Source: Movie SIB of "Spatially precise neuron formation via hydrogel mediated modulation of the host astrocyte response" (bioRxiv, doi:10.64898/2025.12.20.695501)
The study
The authors use adeno-associated virus (AAV, serotype DJ) with an astrocyte-targeted promoter (gfaABC1D) to express the transcription factor SOX2 in astrocytes, and test whether this changes the cells' identity and division. They also design an injectable hydrogel to deliver the virus in mouse brain.

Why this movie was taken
It is the control culture, paired with a movie of cells given AAV-SOX2-mCherry. Primary astrocytes from the cortex of newborn Swiss mice received AAV-mCherry, which carries the mCherry tag without SOX2. The view is a single transmitted-light panel from an IncuCyte live imager; no fluorescence channel is evident in the frames seen, so mCherry cannot be read. The text says cells were imaged every 4 h for 7 days after transduction; no clock is printed, and the file has more distinct frames than that schedule gives, so frame timing is uncertain. Scale bar 300 µm; printed field 1.70 x 1.27 mm.

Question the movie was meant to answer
How do the number, coverage and shape of astrocytes given the control virus change, if at all, over the recording?

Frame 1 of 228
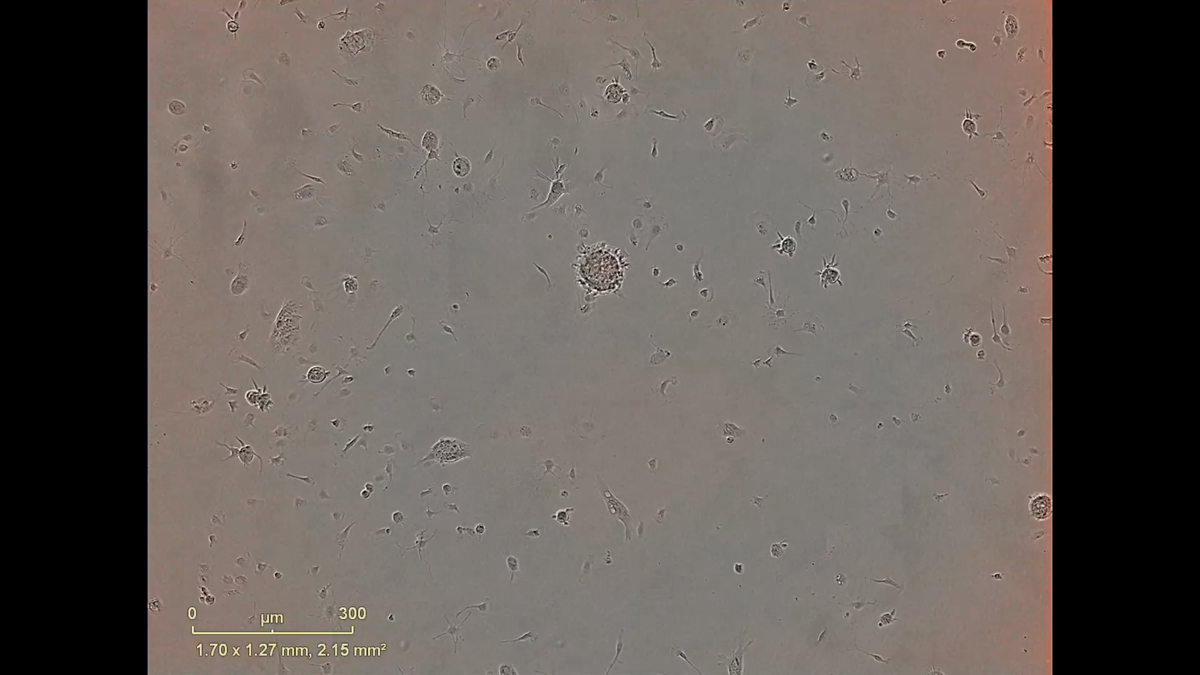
This culture holds primary cortical astrocytes from newborn mice, glia still young enough to divide. On plastic, such cells typically attach, flatten, migrate and proliferate until contact with neighbours slows them. AAV-DJ should enter them and persist mostly as non-integrated genomes, from which the astrocyte-targeted promoter drives mCherry. Since mCherry should be biologically inert, this control asks what the cells do under culture and viral exposure alone, the baseline against which any SOX2 effect on identity or division must be judged. A weak fluorescence overlay seems to be blended into the image, but no single cell shows a distinct signal here, so transduction cannot be confirmed cell by cell.

The population is now sparse and far from confluent: most cells stand alone, with bare substrate between them and few contacts, so crowding should not yet limit spreading or division. Their shapes are mixed. Some are small and compact, some are bipolar or carry several thin processes, and a few are broad, flat and granular. The compact cells may be recently attached, stressed or dying; one frame cannot separate these. A spiky mass roughly 100 µm across is probably an undissociated clump or aggregate, with cells or processes projecting from its rim. Shape alone does not establish identity, and microglia or oligodendrocyte precursors, common in such preparations, could account for some of the small branched cells.

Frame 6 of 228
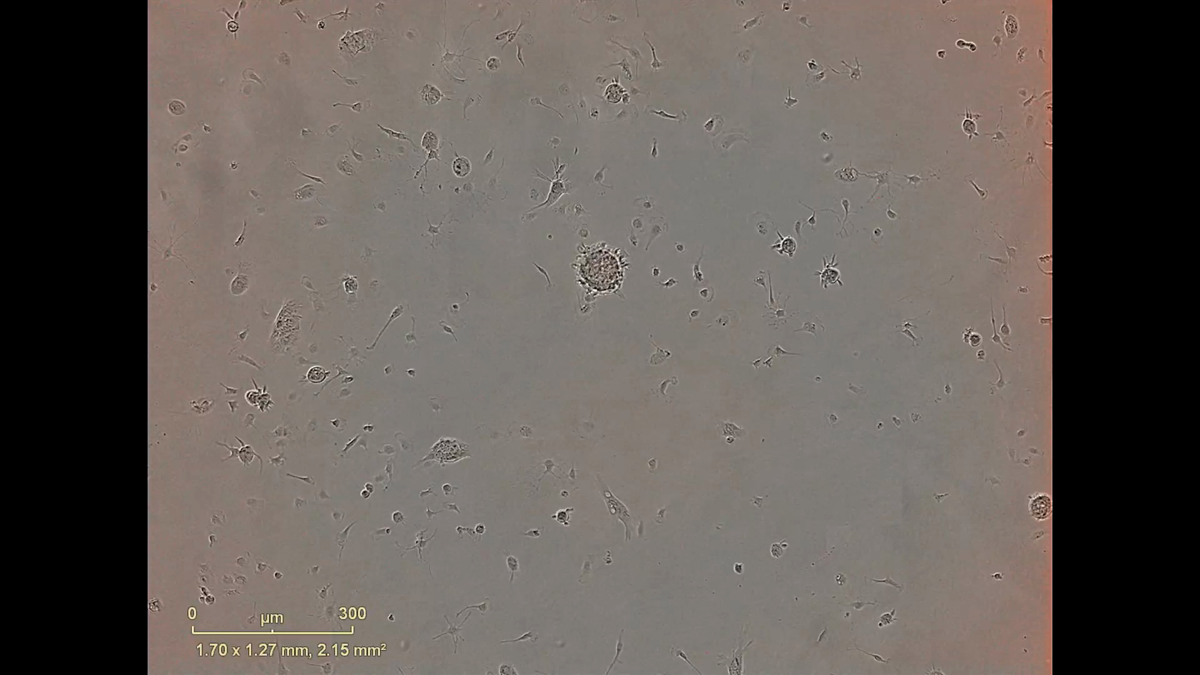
The culture did not visibly change over this interval. The same isolated cells keep their positions and outlines, the bipolar cells keep their long processes at the same length, and the spiky aggregate neither sheds cells nor flattens. No cell rounds up and splits, detaches or newly attaches.

Live glia in sparse culture usually remodel their fine processes within minutes to hours, and microglia, if present, tend to move faster still. A stillness that extends to the thinnest processes across the whole field is therefore more likely to mean that little or no biological time has passed, perhaps one acquisition held over several frames, than that the cells are quiescent. It gives no evidence for or against division or viral toxicity, and it leaves the compact cells unresolved as attaching, stressed or dying. The sparse starting state remains the baseline.

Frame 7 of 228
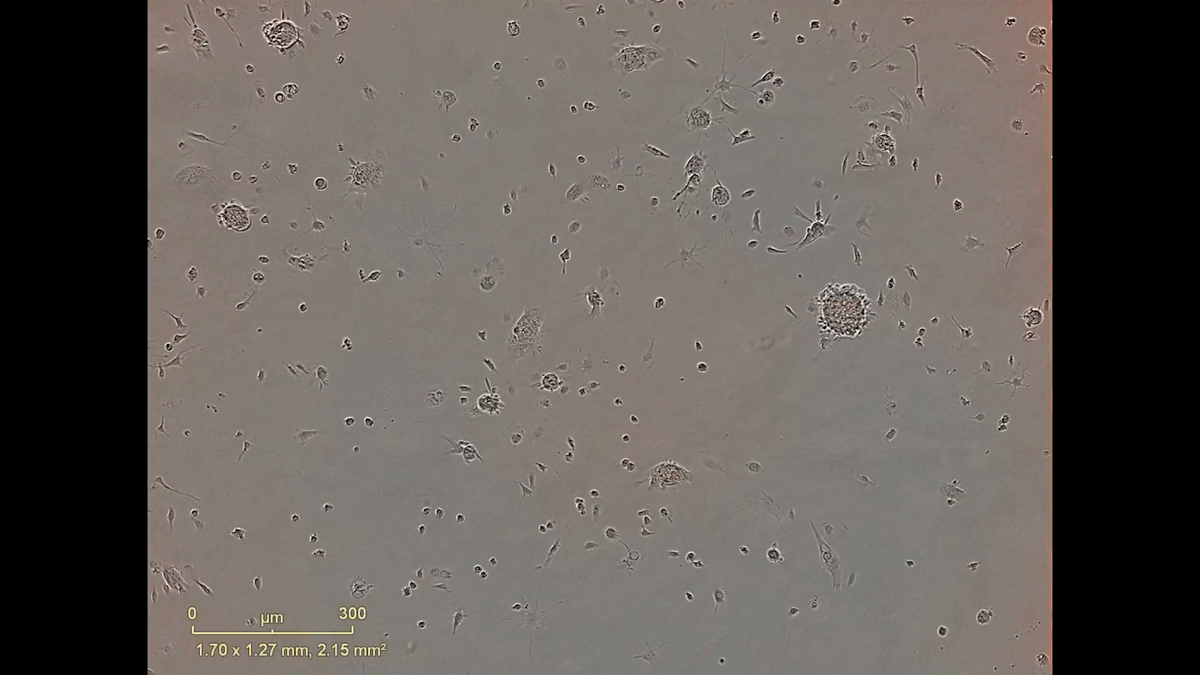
The astrocyte culture did not migrate as a sheet. Its landmark cells, including the spiky aggregate, the nearby branched cell and the large spindle-shaped cell, moved together and turned by several degrees while roughly keeping their arrangement. The dish was probably removed and reseated, so cells at the margins cannot be counted as gained or lost.

Within the shared area, many small cells now look rounder, more compact and more sharply outlined, with fewer faint, spread cells among them. Several larger branched cells keep their arms, and the aggregate stays intact. Selective retraction in the small cells would fit weakened adhesion or actomyosin contraction, perhaps after cooling, a medium change or fluid shear. Early death, newly settled cells or a focus change could also contribute. Rounding alone is not mitosis, and no cell can be seen splitting. With no SOX2 vector here, any real stress belongs to the baseline, although a viral contribution cannot be separated from handling.

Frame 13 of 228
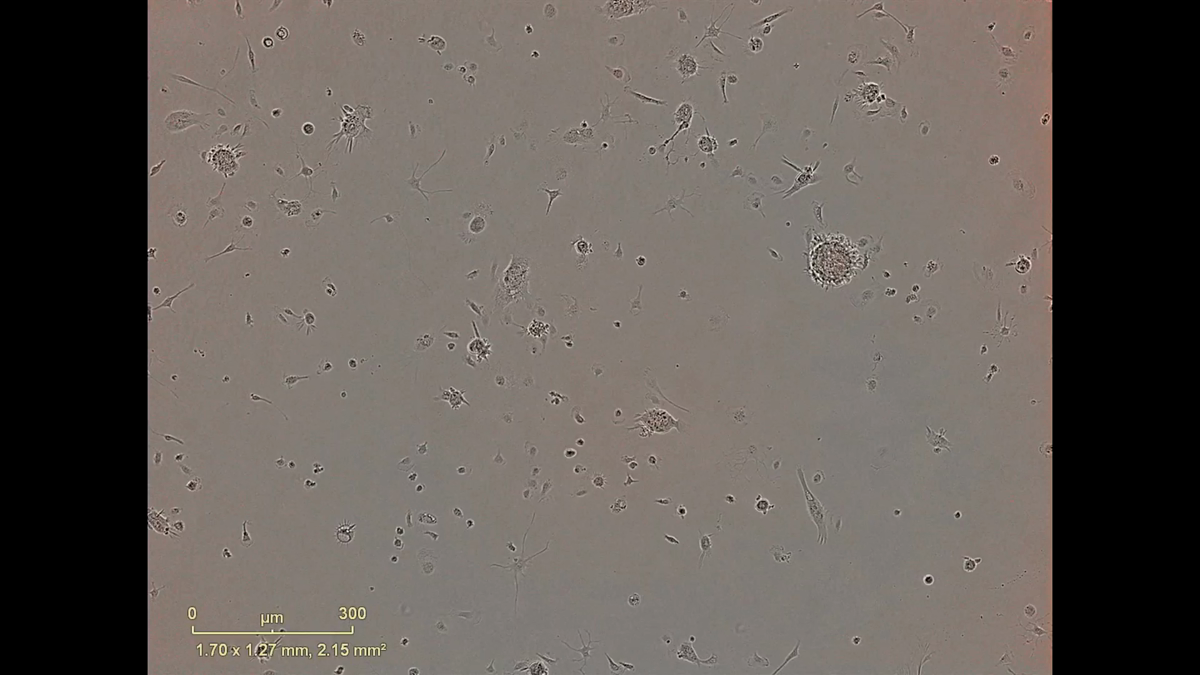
Some small cells in the control culture are spreading again, while many stay compact. Beside the large aggregate several cells now have thin, flat margins. Elsewhere, some cells have extended or thickened processes: one previously compact, short-tailed cell has three arms, and the smaller clumps look spikier. Actin-driven protrusion and new adhesions probably underlie this. The large spindle cell keeps its form and the main aggregate stays intact, so remodelling is uneven.

Where thin margins and new arms are clear, the earlier rounding was at least partly reversible, favouring incomplete attachment or passing stress over widespread death. Outlines soften across the whole field, in small cells whose shape does not change as well as in spreading ones, so a focus change exaggerates the recovery. Lasting damage from control vector is not evident.

The culture changed in one step after five identical frames, supporting held acquisitions, probably about 4 h apart. The field shifted again, so cells at the margins cannot be counted. The culture remains sparse, with no identifiable division.

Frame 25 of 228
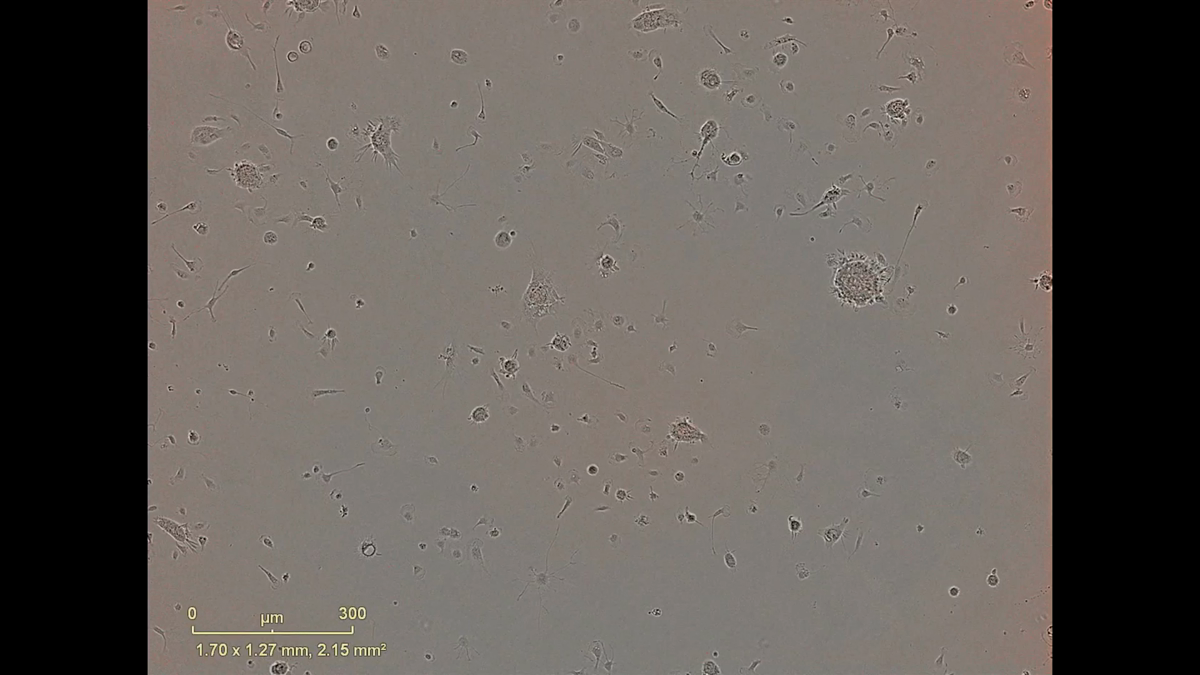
The culture is remodelling cell by cell without filling in. The large spindle cell, stable until now, shortens in two steps into a compact body with short processes, probably by releasing adhesions at its ends and pulling in its tail through actomyosin contraction. A three-armed cell nearby also retracts to a rounder, spiky form, while a radially branched cell keeps its crown of fine processes. Retraction and extension therefore coexist, which argues against uniform recovery or uniform toxicity.

The small cells around the aggregate rearrange relative to it: several spread between the two acquisitions, and a long-tailed cell now lies beside it. This suggests active migration, perhaps including microglia or oligodendrocyte precursors, though sparse sampling prevents secure tracking. The aggregate itself stays intact.

Images renew about every six frames, giving roughly 38 acquisitions, close to the stated schedule, so this interval probably spans about 8 h. Coverage stays sparse, with no identifiable division or net growth.

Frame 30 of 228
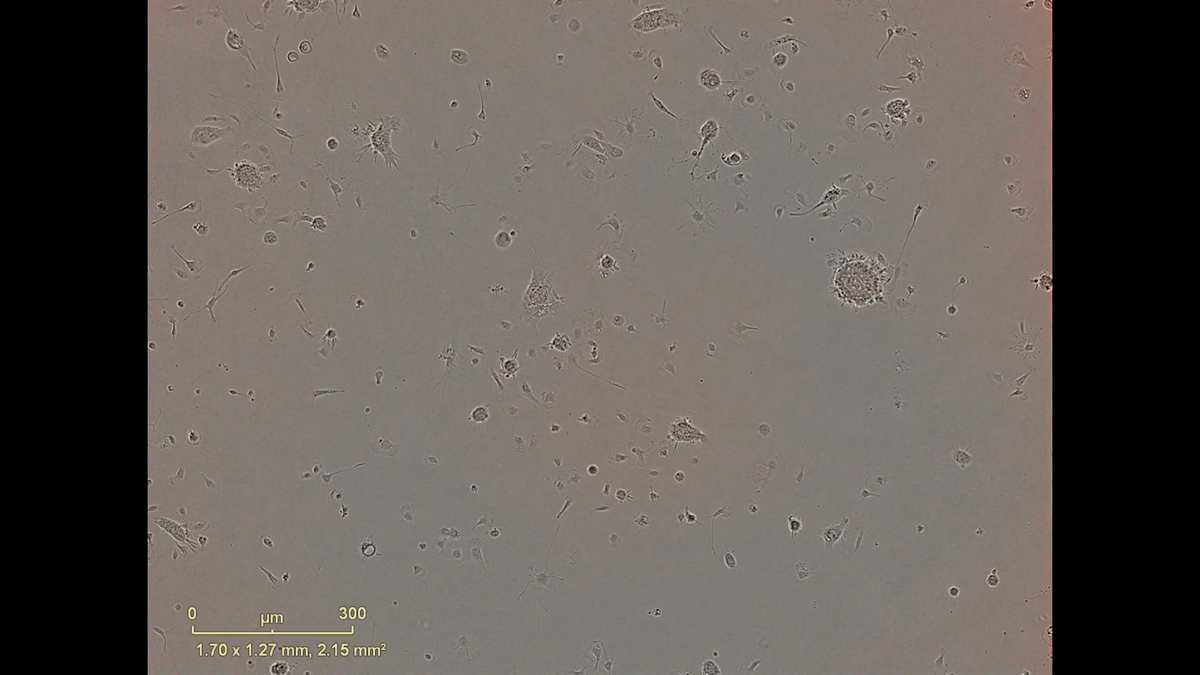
The control culture did not visibly change over this interval. Even the fine processes that glia remodel most readily, such as the crown of the radially branched cell and the long tail of the cell beside the main aggregate, keep the same length and course, and the small cells around that aggregate hold their places. No cell divides, detaches or spreads.

This fits one acquisition held across all these frames, as expected if images renew about every six, so probably no biological time has passed. The stillness therefore cannot be read as quiescence, nor as an end to the retraction and migration seen just before. Whether the retracted spindle cell will re-extend or die, and whether the compact cells elsewhere are viable, remains open. The baseline is still a sparse population with ample free substrate and no evidence for net growth or loss.

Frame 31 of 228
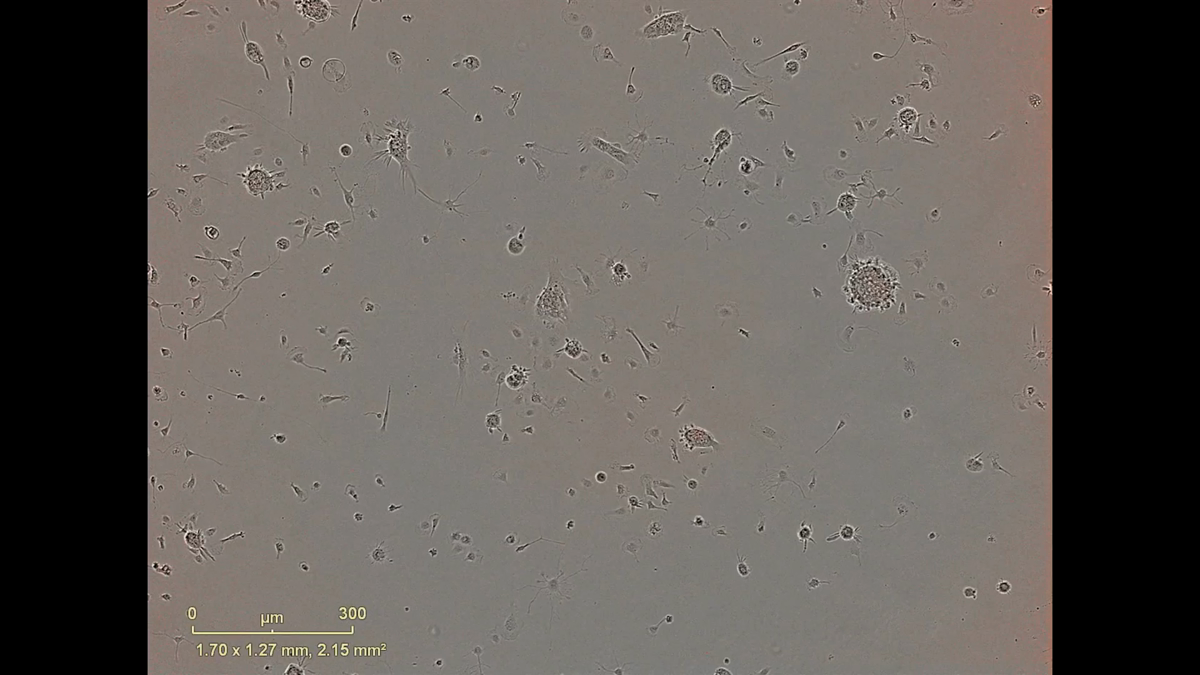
The control astrocyte culture resumes remodelling, mainly by cells changing shape and position rather than increasing in number. Just above the main aggregate, an elongated body with a long tail has rounded up and keeps only short processes, probably as rear adhesions release and actomyosin pulls the tail in. A stretched clump near the opposite edge of the field also looks more compact and spiky. Two radially branched cells keep their crowns, so retraction remains selective rather than culture-wide.

The long-tailed cell beside the aggregate has left its place, while thin, spread cells now occupy other spots around the rim. This supports active migration, though the tailed cell cannot be traced and may have retracted or detached. Elsewhere, a long process now links a spiky clump with a neighbouring branched cell, perhaps contact-seeking outgrowth.

The image renewed exactly when expected, supporting a roughly 4 h step. Substrate stays mostly bare, with no identifiable division.

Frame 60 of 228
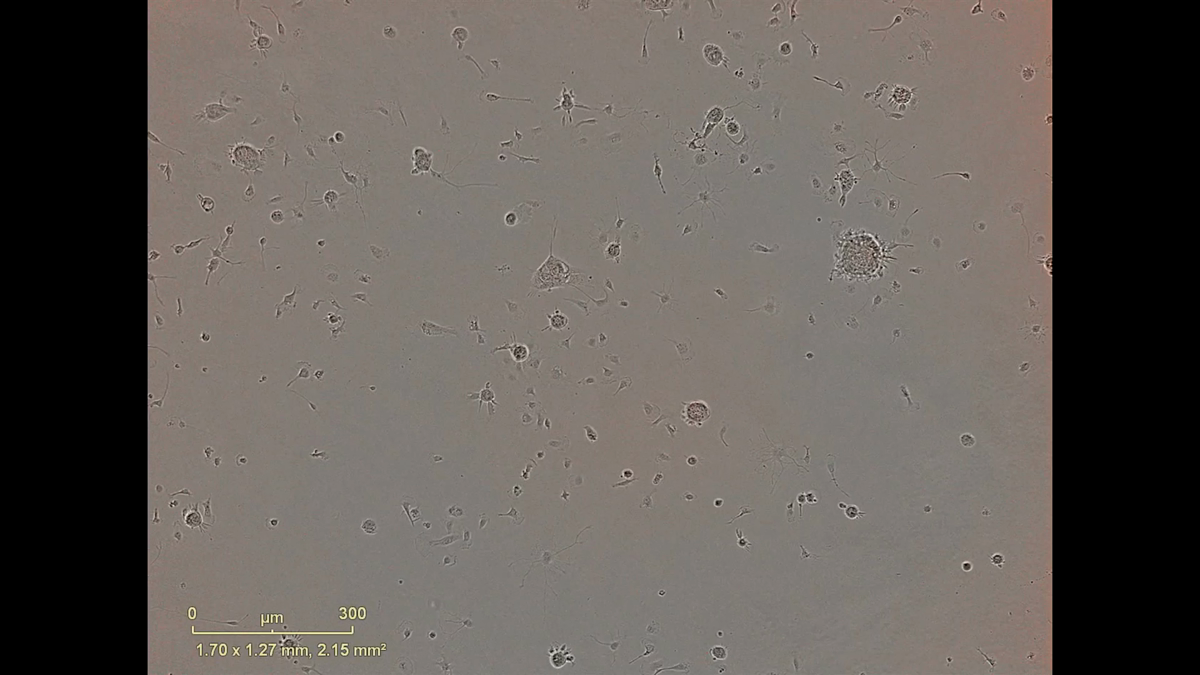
The control culture is reorganising its attachments over about four acquisitions, probably some 16 h, still without filling in. The main aggregate, previously compact, is now anchoring: one flank spreads into a flat, straight-edged margin, and the opposite rim sends out a fan of long processes. Cells in or on the clump are probably building new substrate adhesions, although visiting migrants could contribute. A branched cell above it lengthens its arms, and the large triangular granular body extends a long process from its apex.

Elsewhere contraction wins. The spindle-shaped clump below mid-field rounds up, and the spiky clump linked to a branched neighbour first elongates, then condenses and loses most of its spikes. Such opposite outcomes favour local differences in adhesion and contractility over uniform viral toxicity.

One spiky cell gives way to two small, touching, rounded bodies. This could be division, but fragmentation or an arriving neighbour fits too. Substrate remains mostly bare, with no clear net growth.

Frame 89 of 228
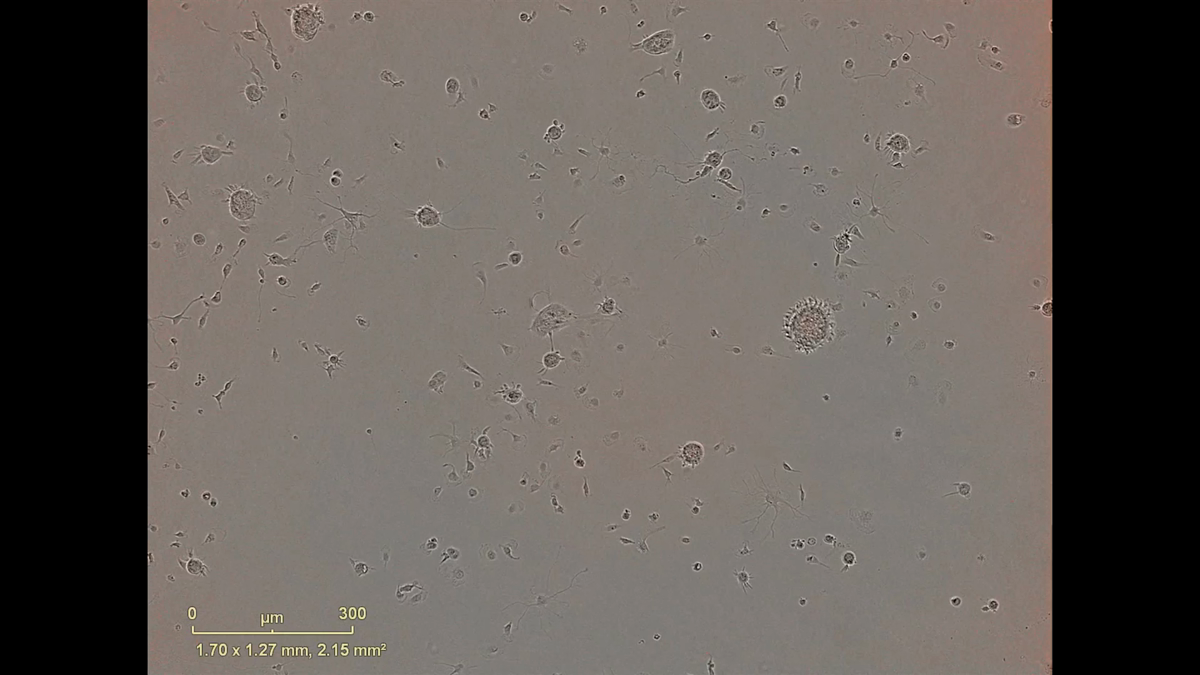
The largest aggregate has given up its partial anchorage. Over about five acquisitions, probably some 20 h, its flattened flank and fan of long processes draw in, leaving a compact ball ringed by short spikes. It also moves about 100 µm past neighbours that keep their arrangement, mostly early and consistently in one direction. This is more than reseating of the dish. Cell-cell cohesion and actomyosin tension probably outcompeted weak substrate adhesions, and the clump then crawled on its rim cells or was passively displaced. The anchoring I described at frame 60 was therefore transient.

Other clumps follow suit in part: a lobed one rounds into a spiky ball but keeps its long process. The triangular granular body loses its apical process, yet touches neighbouring clumps through short ones. Radially branched cells hold their crowns, while very long, thin cells appear and vanish between acquisitions, suggesting fast migration or shape change, possibly by non-astrocytic glia.

The control culture thus keeps remodelling without filling the substrate or showing an identifiable division.

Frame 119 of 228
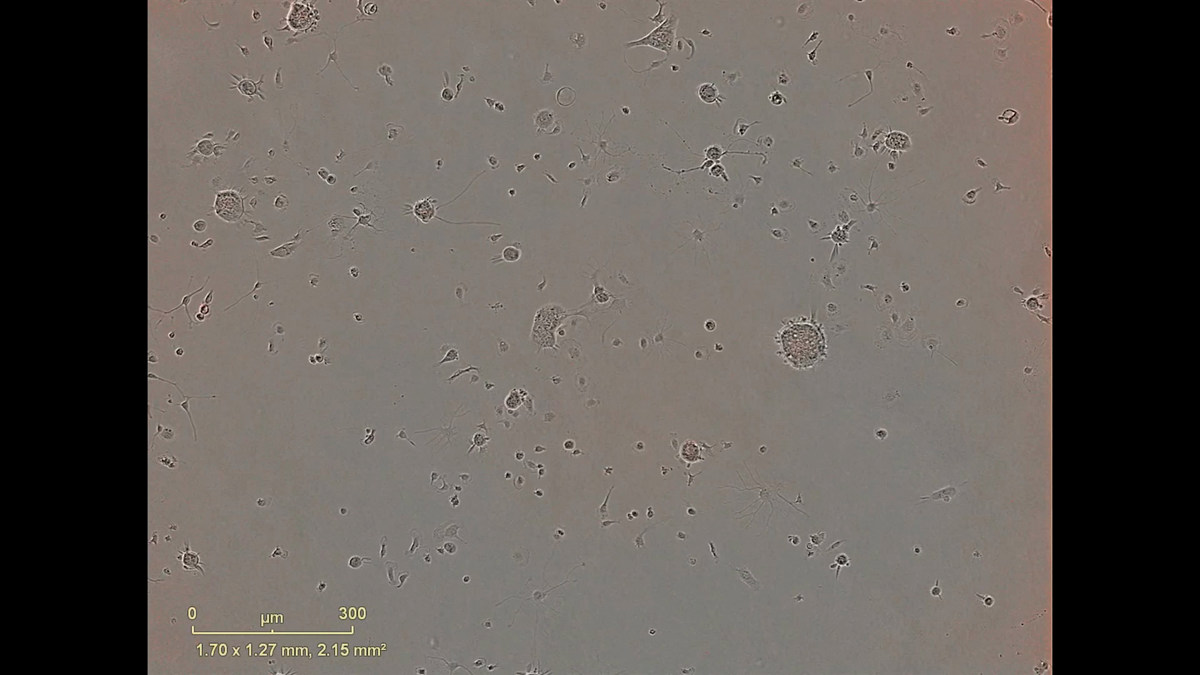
Cohesion within the control culture is now joining clumps as well as compacting them. Over about five acquisitions, probably some 20 h, the clump touching the triangular granular body draws against it and merges into one rounded, granular mass. Cadherin-type adhesion and actomyosin tension probably drive this, as in other coalescing cell aggregates. It lowers the number of separate bodies without any cell loss.

Attachment gains elsewhere: an oval clump near the field edge flattens into a broad triangular sheet and stays that way, while the clump with one long process grows a second. The largest aggregate remains a ball, its long spikes replaced by a shorter, blunter fringe, and drifts roughly 40 µm past neighbours that hold their places. Four radially branched cells keep their crowns.

One rounded cell becomes a hollow ring, suggesting a large vacuole or swelling, possibly degeneration. The free substrate stays mostly bare, with no identifiable division or clear net growth.

